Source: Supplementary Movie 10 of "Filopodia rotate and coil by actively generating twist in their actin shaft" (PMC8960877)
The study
The authors combine optical tweezers with confocal microscopy to study the actin core, the movements and the forces of filopodia in several cell types. They also pull thin membrane tethers from living cells as artificially extended filopodia.

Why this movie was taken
It is an example of the tether-pulling assay. The cell is a human MCF7 breast cancer cell transiently expressing EGFP Lifeact-7, a marker of F-actin (cyan). The round grey-white object is a 4.95 µm bead seen in reflection (grey). It is coated with vitronectin, which binds transmembrane integrins. In this assay an optically trapped bead is pressed against the cell, then drawn away to extract a tether, and holds the tether's far end. There is one panel. According to the caption, after extraction the image is zoomed in and the focus adjusted to bring the tether into the imaging plane, so a change in view may come from the operator. Total time is 450 s; the caption gives a 5 µm scale bar. No drug or silencing is mentioned.

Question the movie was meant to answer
What happens to the F-actin signal and the shape of a membrane tether after it is pulled from a cell and held by a bead?

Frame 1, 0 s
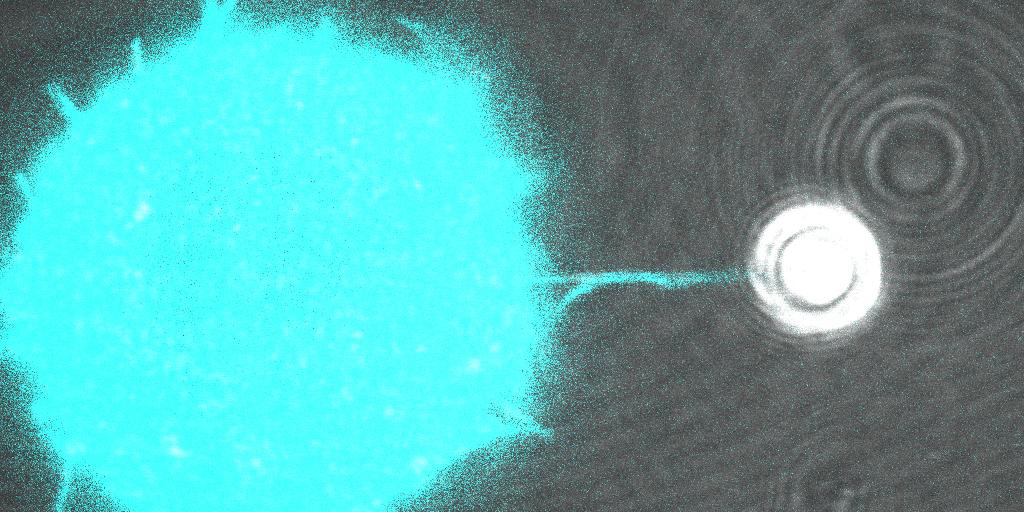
This MCF7 cell is joined to a vitronectin-coated bead by a thin tube of its own plasma membrane, probably gripped through integrins. In living cells, membrane is pinned to the actin cortex by linker proteins; a sharp pull peels it away and draws it into a narrow tube, held taut by membrane tension and residual membrane-cortex adhesion. A fresh tether is generally expected to contain little F-actin. The experiment asks whether the cell then builds or pushes an actin core into it, as in a filopodium, and whether that core bends, pulls or twists the tube.

The tether already carries Lifeact signal, unevenly: it is strong along the cell-proximal and middle stretch and fades toward the bead. Faint signal alone could be unbound reporter in cytosol, but the strong stretch probably contains filaments. The base is forked, with a faint straight strand running to the cell and a brighter curved one joining it from the side. The curved strand may be a pre-existing filopodium lying against the tether, a second tether that has merged with it, or a bent actin bundle. Short Lifeact-positive protrusions elsewhere on the margin show that this cell makes actin-rich projections unaided. The cell body is saturated, so its cortex cannot be assessed.

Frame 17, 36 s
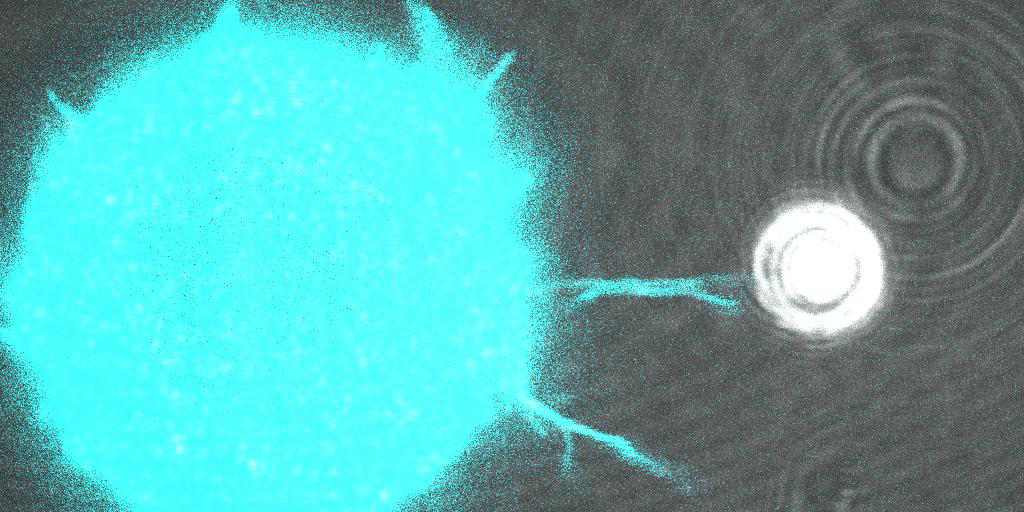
The bright actin-rich strand and the tether now look like two structures. A straight, weakly labelled tube still runs from cell to bead, as expected of membrane under tension, while the Lifeact-rich strand lies along its middle and diverges at both ends. Its cell-side end loses its visible link to the cell body by about 25 s. Its far end comes free from about 29 s: at 31 s the tip curls about 1.5 µm to one side of the tube beside the bead, and by 36 s it has flipped about 1 µm to the other side. A free tip that whips across the tube while the tube stays straight favours a bent filopodium turning on or beside the tether, with its root probably out of focus. The strong signal I assigned to the tether may therefore belong largely to this strand, although a buckled core deforming the tube is not excluded.

Lower on the margin, a long filopodium comes into view by 11 s and swings about its base through roughly 60° toward the tether between 18 and 36 s. Its sudden appearance suggests it swept into focus rather than grew. In other work, myosin-driven twisting of the actin core rotates filopodia; drifting fluid could also contribute here.

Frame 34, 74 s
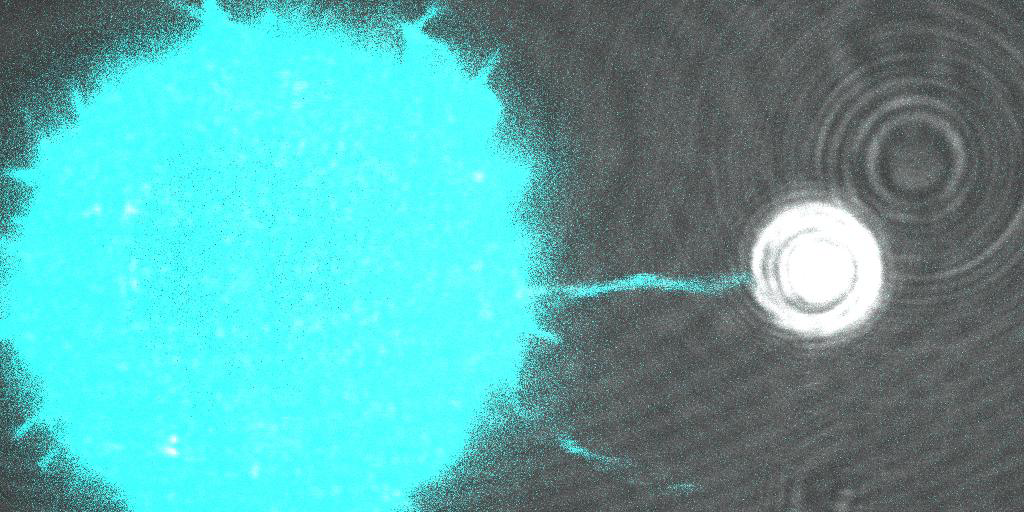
The actin-rich strand settles back along the tether, and the two now look like one gently bent line. The strand's free tip kinks sharply away at 38 s, drops from view by 42 s and shows again briefly near the bead at 51 s, so it is still separate then. From about 56 s the line bows at mid-length, by roughly 0.25 µm at 74 s; the bright Lifeact follows the bow and weaker signal continues to the bead. Empty membrane under tension should stay straight. The bead creeps about 0.1 µm toward the cell between 42 and 74 s, so the pull on it is probably rising, and slack does not explain the bow. An actin bundle inside the tube, compressed or twisted, could buckle it. But the displaced fork near the base persists to 74 s, so a bowed filopodium lying along a fainter, straighter tube explains the line at least as well.

The lower filopodium dims along its length at 49 s, is lost by 53 s, then returns as detached segments at 67 to 74 s. This suggests sweeping through the focal plane rather than disassembly or severing, consistent with continued three-dimensional swinging.

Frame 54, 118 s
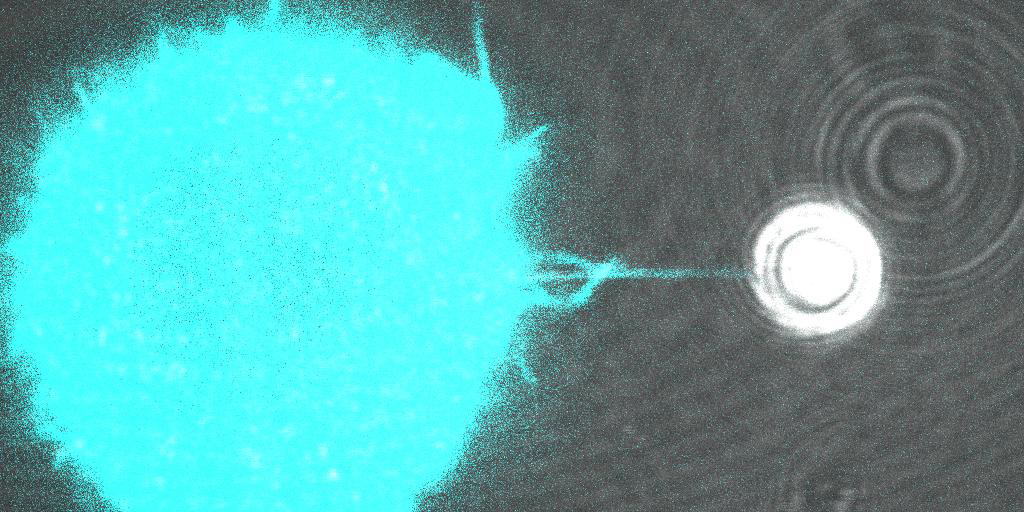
The actin-rich strand folds up and withdraws from the tether, leaving a straight, weakly labelled tube, the clearest sign so far that the strand and the tube are separate. The strand still lies along the tube at 89 s, kinks at mid-length at 91 s, has its outer part pointing back toward the cell by 94 s, and has collapsed to the base by 98 to 100 s. Lifeact along the bead-side half then falls to about a third of its level in the first 30 s, so most of the signal there belonged to the strand. A filopodium turning out of the focal plane would look like this. In tethers pulled from axons, actin inside the tube also buckles helically as it retracts (PMC13578904), which remains possible here.

A new thick curved strand extends onto the tube from about 105 s, and at 118 s a second converges from the other side, while the straight tube still runs between them to the cell. They are probably filopodia touching or wrapping the tether, though crossing in depth could mimic wrapping.

The bead creeps a further 0.1 µm or so toward the cell until about 105 s, then eases back, so the pull probably peaks around the withdrawal.

The lower filopodium shortens to a bright spot at 76 to 80 s, as if seen end-on, and shows a sharp kink at 89 to 96 s before leaving view, so its shaft bends as well as swings.

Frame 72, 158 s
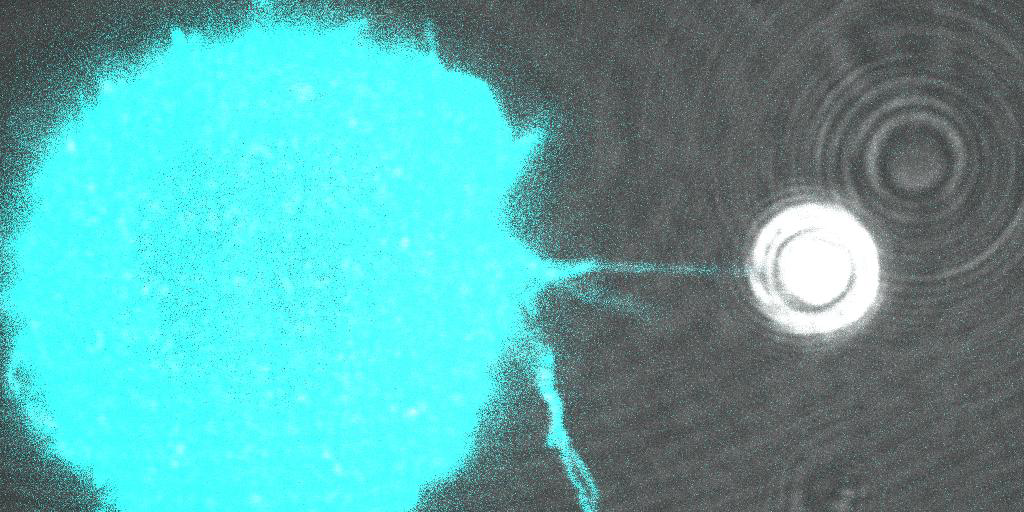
The strands around the tether base close up into one root: the fork narrows toward the cell between 118 and 138 s, and by 145 s the cell margin tapers as a cone into a single tube. Elsewhere, neighbouring membrane tubes are known to coalesce at their bases because merging reduces membrane energy; adhesion or actin bundling could also zip these strands together. The proximal third now looks like a short Lifeact-rich segment ending rather abruptly, with weak signal continuing to the bead. It could be an actin core inside the tether or a filopodium lying against it. Its tip barely advances, so the cell shows no clear actin extension toward the bead.

The lower filopodium returns at 131 s with forked ends, and its long arm bends sharply by 145 s. At 158 s, two strands appear intertwined, so at least some "branches" are probably adhering filopodia, perhaps coiled by rotation, though overlap in depth could mimic this. A faint strand also swings into view below the tether from 151 s.

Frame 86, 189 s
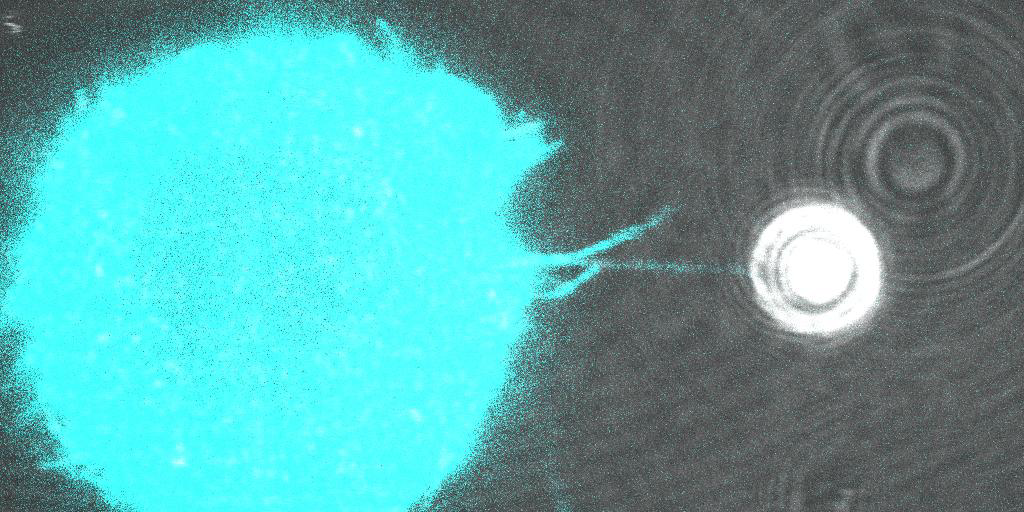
A filopodium sweeps past the tether, separating a mobile actin-rich protrusion from the membrane tube. The faint strand below the tether at 158 s lies along it by 163 to 169 s, then emerges on the other side with a free tip and pivots to about 25° above it by 178 s, probably the same filopodium throughout. The tether stays straight, so the filopodium likely crosses at another depth without gripping it. Myosin-driven rotation of the actin core could drive the sweep, though fluid drift is not excluded. Crossings like this could also explain some earlier brightening of the tether.

The tether's root opens again: from about 165 s a short, curved Lifeact-rich strand parts from it on the cell side while its tip stays on the tube. This weakens my suggestion that the strands had coalesced, because merged membrane tubes would not be expected to separate so readily. It is more likely another filopodium attached to the tube by its tip, although a buckled actin core in the root is not excluded; no core visibly advances along the weakly labelled tube.

The lower filopodium resolves into a mostly single curved shaft by 174 s, weakening my coiling suggestion, and has largely left focus by 187 s, too fast for likely disassembly.

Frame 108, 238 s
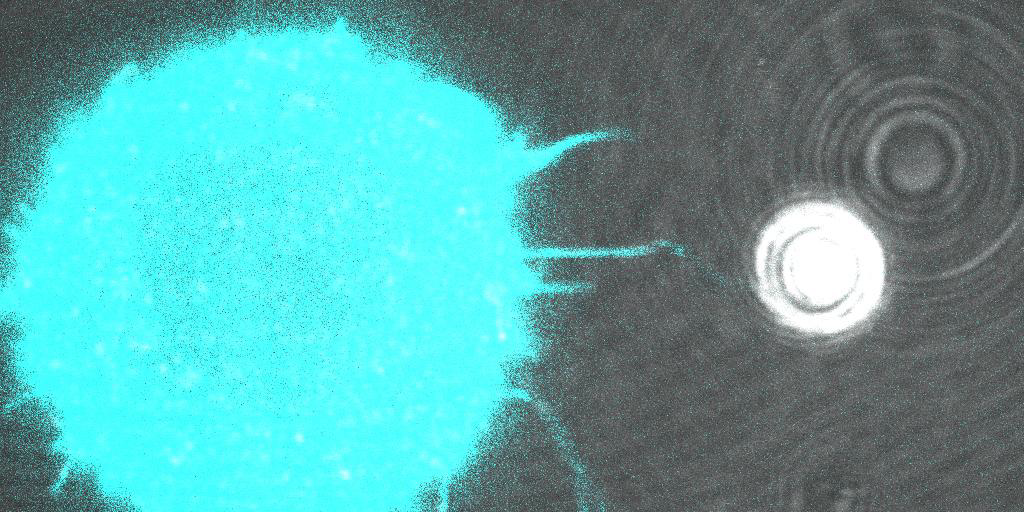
The mobile filopodium swings back onto the tether, and the two then bend as one line, so my suggestion that it passes without gripping now looks weaker. Between 196 and 200 s, as it falls into line with the tube, the bead steps about 0.1 µm away from the cell, so the pull on it has probably dropped. The combined line arches by about 0.4 µm at 214 to 218 s and flattens by 223 to 229 s. At 236 s its bead-side part swings sharply aside by nearly 0.8 µm, with another small bead step away from the cell, and at 238 s the bright stretch ends in a small hook. The weakly labelled distal stretch is deflected too, so an actin bundle attached to the tube or inside it is probably bending, pushing or twisting it while tension is reduced. A straight tether lying out of focus could still mislead us. Lifeact now reaches about 60 to 70% of the way to the bead, roughly the filopodium's length at 189 s, so realignment explains this without core growth.

The curved strand at the tether's root lets go: a short free filopodium appears beneath by 214 s and stands alone by 223 s. Farther up the margin, another filopodium lengthens by roughly 2 µm, through growth or tilting into focus, then curves.

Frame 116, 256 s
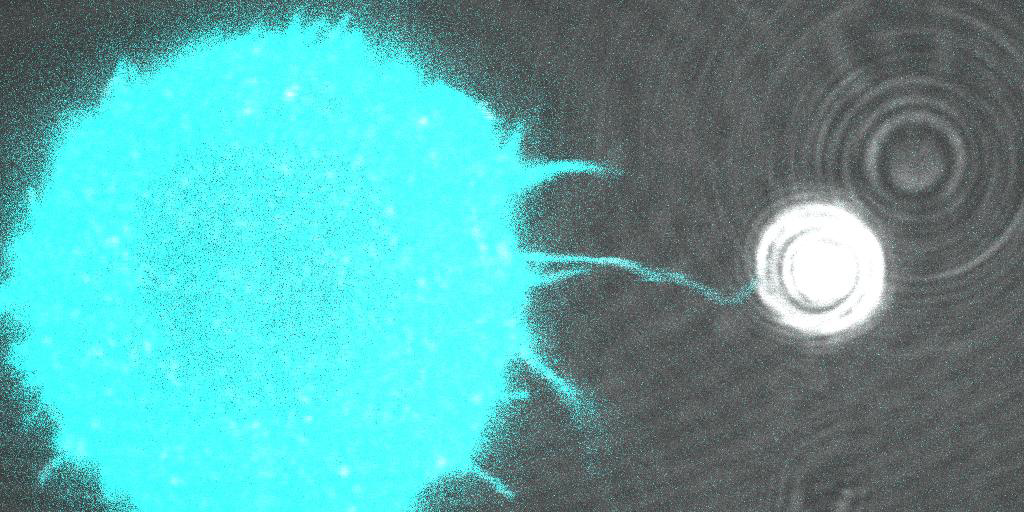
The tether now bends along its whole length, and its bead-side part flips from one side to the other: it dips at 241 s, loses its distal part from focus at 245 to 250 s, arches the opposite way beside the bead at 252 s, steps at mid-length at 254 s and dips sharply again at 256 s. Deflections reach almost 1 µm. No straight tube is visible beneath these bends, which weakens my caution that a straight tether out of focus was misleading us. A bend that leaves the focal plane and returns on the other side is what a turning, buckled actin core would produce. The bead remains about 0.1 µm farther from the cell than before 196 s, so reduced tension probably lets the tube bend; slack or an attached filopodium could contribute.

Lifeact now runs continuously to the bead. Focus explains why that stretch vanished, but it returns about 1.6 times brighter than the straight tube was before 236 s, so more labelled actin has probably entered it, by growth or sliding of a core or with an attached filopodium. The step happened while the stretch was out of view, so no advancing front was seen.

The lower filopodium swings toward the tether, its forked end becoming a single shaft by 247 s, and a neighbour below swings the same way. Rotating actin cores or shared fluid flow could do this.

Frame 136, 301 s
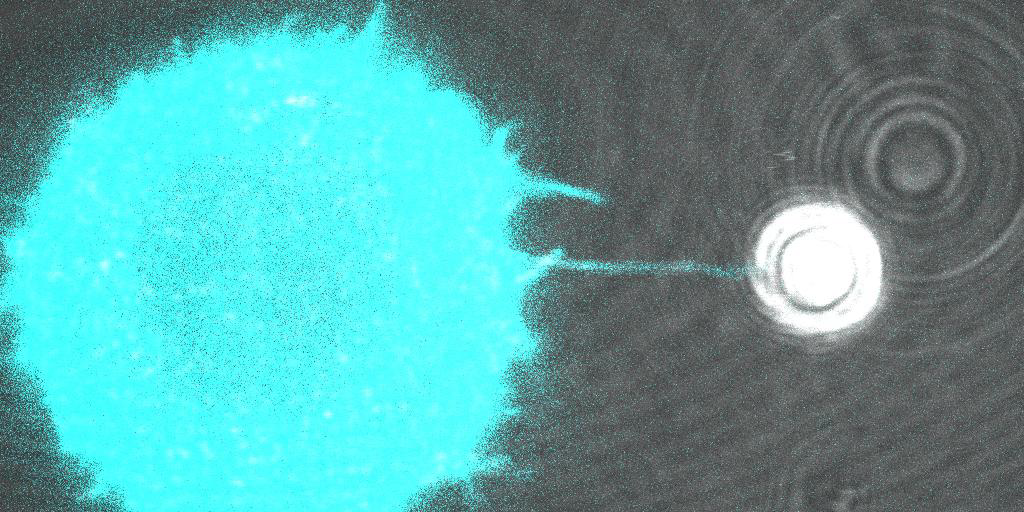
The tether relaxes from several sharp bends to a nearly straight tube as tension recovers. The dip beside the bead at 256 s has become a slight rise by 263 s, another change of side, and the remaining shallow sag flattens by 278 to 285 s. The bead creeps back toward the cell by somewhat under 0.1 µm between about 270 and 301 s, so the pull on it is probably increasing while the tube straightens. A buckled core turning about its axis and then unwinding or reattaching could do this, though changing slack or a detaching filopodium could too.

Lifeact stays continuous to the bead after straightening, and its bead-side stretch is still about 1.6 times brighter than when the tube was straight before 236 s, although the part near the cell has dimmed. This makes added distal actin more likely than a fleeting focus effect. The signal is weaker than in the neighbouring filopodium, so it may mean few filaments, with some unbound reporter.

A short filopodium at the base lies below the tether until 285 s, then crosses it, its tip above by 294 s. The tube barely deflects, so this crossing involves little grip. The filopodium farther up hooks away from the tether at 272 s, then toward it by 285 s, as a rotating bent shaft would, although flow is not excluded.

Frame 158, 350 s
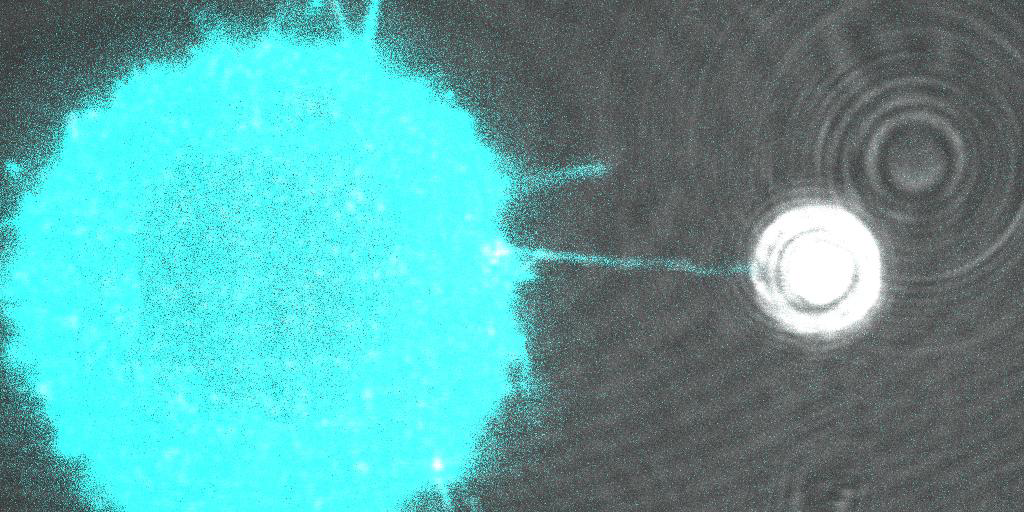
The tether keeps bending and recovering without a visible neighbour alongside its distal half, which favours forces from within the tube, probably an actin core that buckles as it twists. Straight at 310 s, it dips sharply beside the bead at 316 s and looks straighter by 325 s, though its distal part fades. It then sags at mid-length, with a rise nearer the bead at 328 to 334 s, and flattens again by 350 s. As the dip forms, the bead steps slightly away from the cell, by less than 0.1 µm, so bending again accompanies a drop in pull. In tethers pulled from axons, the force falls suddenly when the actin loses its hold and the actin buckles helically as it retracts (PMC13578904); a similar release is plausible here, although changing membrane slack is not excluded.

The short basal filopodium separates below the tether at 325 to 341 s and is too short to cause those distal bends. The filopodium farther up swings its tip away from the tether, then partly back, keeping roughly the same length. At 316 s it curves opposite to the tether's dip, which weakens uniform fluid flow as a shared cause.

Lifeact still reaches the bead, with no clear advance of a core. The reflective spots at the root cannot be read as actin accumulation.

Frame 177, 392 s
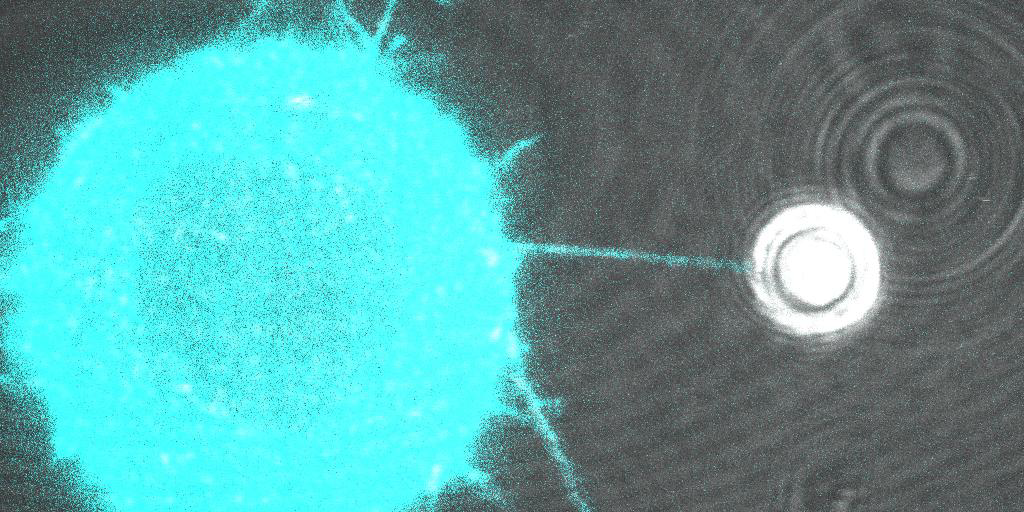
The tether settles into its longest straight spell since bending began at about 205 s: nearly straight by 356 s, it stays so through 392 s. The bead moves about 0.15 µm toward the cell between 348 and 376 s, so the pull on it is probably rising, which fits tension holding the tube straight; it eases back a little by 392 s. An actin core that has regained its hold, or a tighter membrane, could supply this pull, and the frames do not separate them. The tube remains visible along its full length, so a large bend hidden in depth is unlikely. This weakens my picture of a continuously turning, bent core; any such loading must be intermittent. Lifeact still reaches the bead, weaker distally and without a clear advancing front, so a straight core or unbound reporter could account for it.

The neighbouring filopodia keep moving. The one farther up swings its tip away from the tether and loses nearly half its visible length, mostly after 379 s; its base sharpens meanwhile, so tilting through focus fits as well as retraction. Below the tether, a long filopodium is blurred at 385 s and sharp at 392 s, more likely swinging into focus than polymerizing.

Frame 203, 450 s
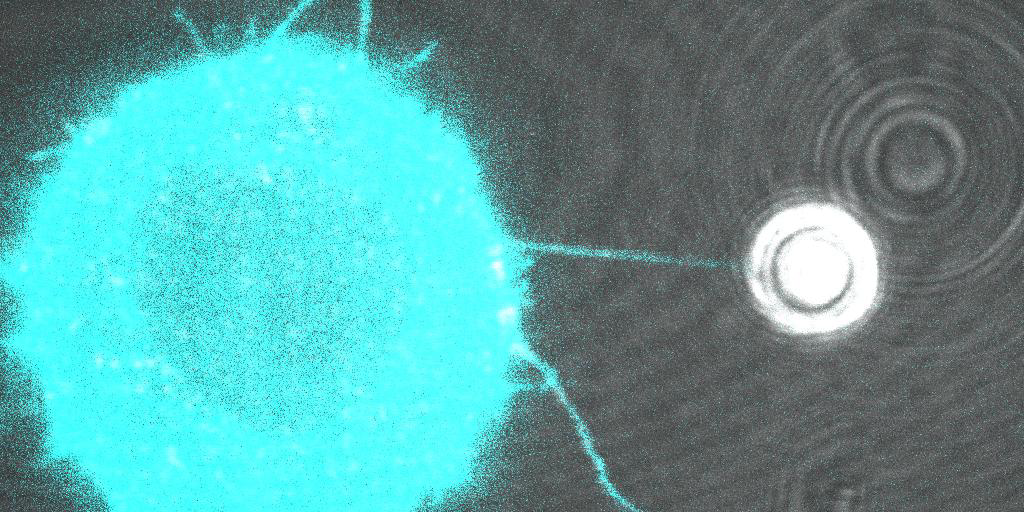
The tether stays straight to the end, just over 100 s since its last clear bend, so membrane tension still dominates and any core is not visibly buckling the tube. The bead sits near its closest position to the cell of the whole recording, consistent with a sustained pull. Lifeact remains stronger near the cell and fades toward the bead by 450 s. No actin front advances; loss of distal filaments, slight defocus or bleaching could explain the fade.

The lower filopodium swings up toward the tether by 412 s, its tip hooked, then back to nearly its starting direction by 450 s. Its distal half blurs on the return and sharpens again at the end, so the shaft probably traces a cone, leaving the focal plane on one side. In other work, myosin-driven turning of the actin core produces such sweeps. The taut, anchored tether would resist weak flow, so its stillness does not exclude drift.

The filopodium farther up dwindles to a stub by 430 s and is no longer distinct at 450 s, through retraction or further tilting.

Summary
The MCF7 cell holds a thin tube of its plasma membrane, anchored at a vitronectin-coated bead, probably through integrins. At 0 s the tube already appears to carry strong Lifeact signal, but much of it belongs to an actin-rich strand lying along it. The strand's free tip flips across the tube at 31 to 38 s, the line bows from 56 to 82 s, and between 91 and 98 s the strand folds and withdraws. A straight, weakly labelled tube remains until about 198 s, while filopodia touch its root and cross it. One then swings onto the tube, and as it aligns the bead steps about 0.1 µm away from the cell. From about 205 to 270 s the tether arches, hooks and flips its bead-side bend from side to side; shorter bends come and go from 316 to 345 s. When the tube comes back into focus at about 252 s, Lifeact reaches the bead about 1.6 times more strongly than before, then slowly declines. From about 348 s the bead moves toward the cell, and the tether is straight from 356 s to the end. Nearby filopodia keep swinging and bending, consistent with turning actin cores, although drift is not excluded.

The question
Partly answered. After the overlapping strand leaves at about 98 s, the tube is straight and holds little Lifeact toward the bead. After about 252 s Lifeact is continuous to the bead and brighter there, while the signal near the cell falls, so actin has probably entered or slid along the tether. The step occurs while the distal tube is out of view, so no advancing front is seen, and an attached filopodium could account for part of it. The tether's shape alternates between straight and bent (straight at 102 to 194 s, arched at 214 s, hooked at 238 s, many bends at 256 s, straight at 301 s, dipped at 316 s, straight from 356 to 450 s). The bends after 198 s begin with small bead steps away from the cell, and straightening goes with creep toward it. If the bead sits in a stationary trap, bending therefore accompanies reduced pull. An actin core that loses its hold and buckles, perhaps with twist, fits best; in tethers pulled from axons, actin that invades the tube pulls the bead, then lets go and buckles helically as it retracts (PMC13578904). Lifeact alone cannot separate sparse filaments from unbound reporter, and force and rotation are not calibrated here.

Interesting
1. The bead is a force gauge in this movie. It shifts by about 0.2 µm along the tether axis in slow creeps toward the cell and abrupt steps away (near 198 and 315 s), while a background reference pattern stays still. This resembles the load-and-fail cycles of actin-invaded axonal tethers (PMC13578904). Confidence is good for the movement and low for the mechanism, because stage or trap drift cannot be ruled out. Calibrated trap force recorded during Lifeact imaging, with actin stabilised or depolymerised, would test it.

2. Filopodia repeatedly meet the tether, sometimes crossing with little deflection (163 to 178 s, 285 to 294 s), sometimes bending with it (198 to 238 s), and the root strands close up and part again (138 to 174 s). Contact may be transient adhesion, or only overlap in depth. Confidence is low. Fast volumetric imaging with a membrane dye, plus blocking of adhesion receptors, would test it.

3. The tether's root lies roughly 1.3 µm farther up the cell margin at 450 s than at 0 s, after moving back and forth, while the bead end shifts much less. The root may slide over the cortex, or the margin may move or rotate beneath it. Confidence is moderate for the shift and low for its cause. Tracking cortical and membrane markers in three dimensions would separate these.

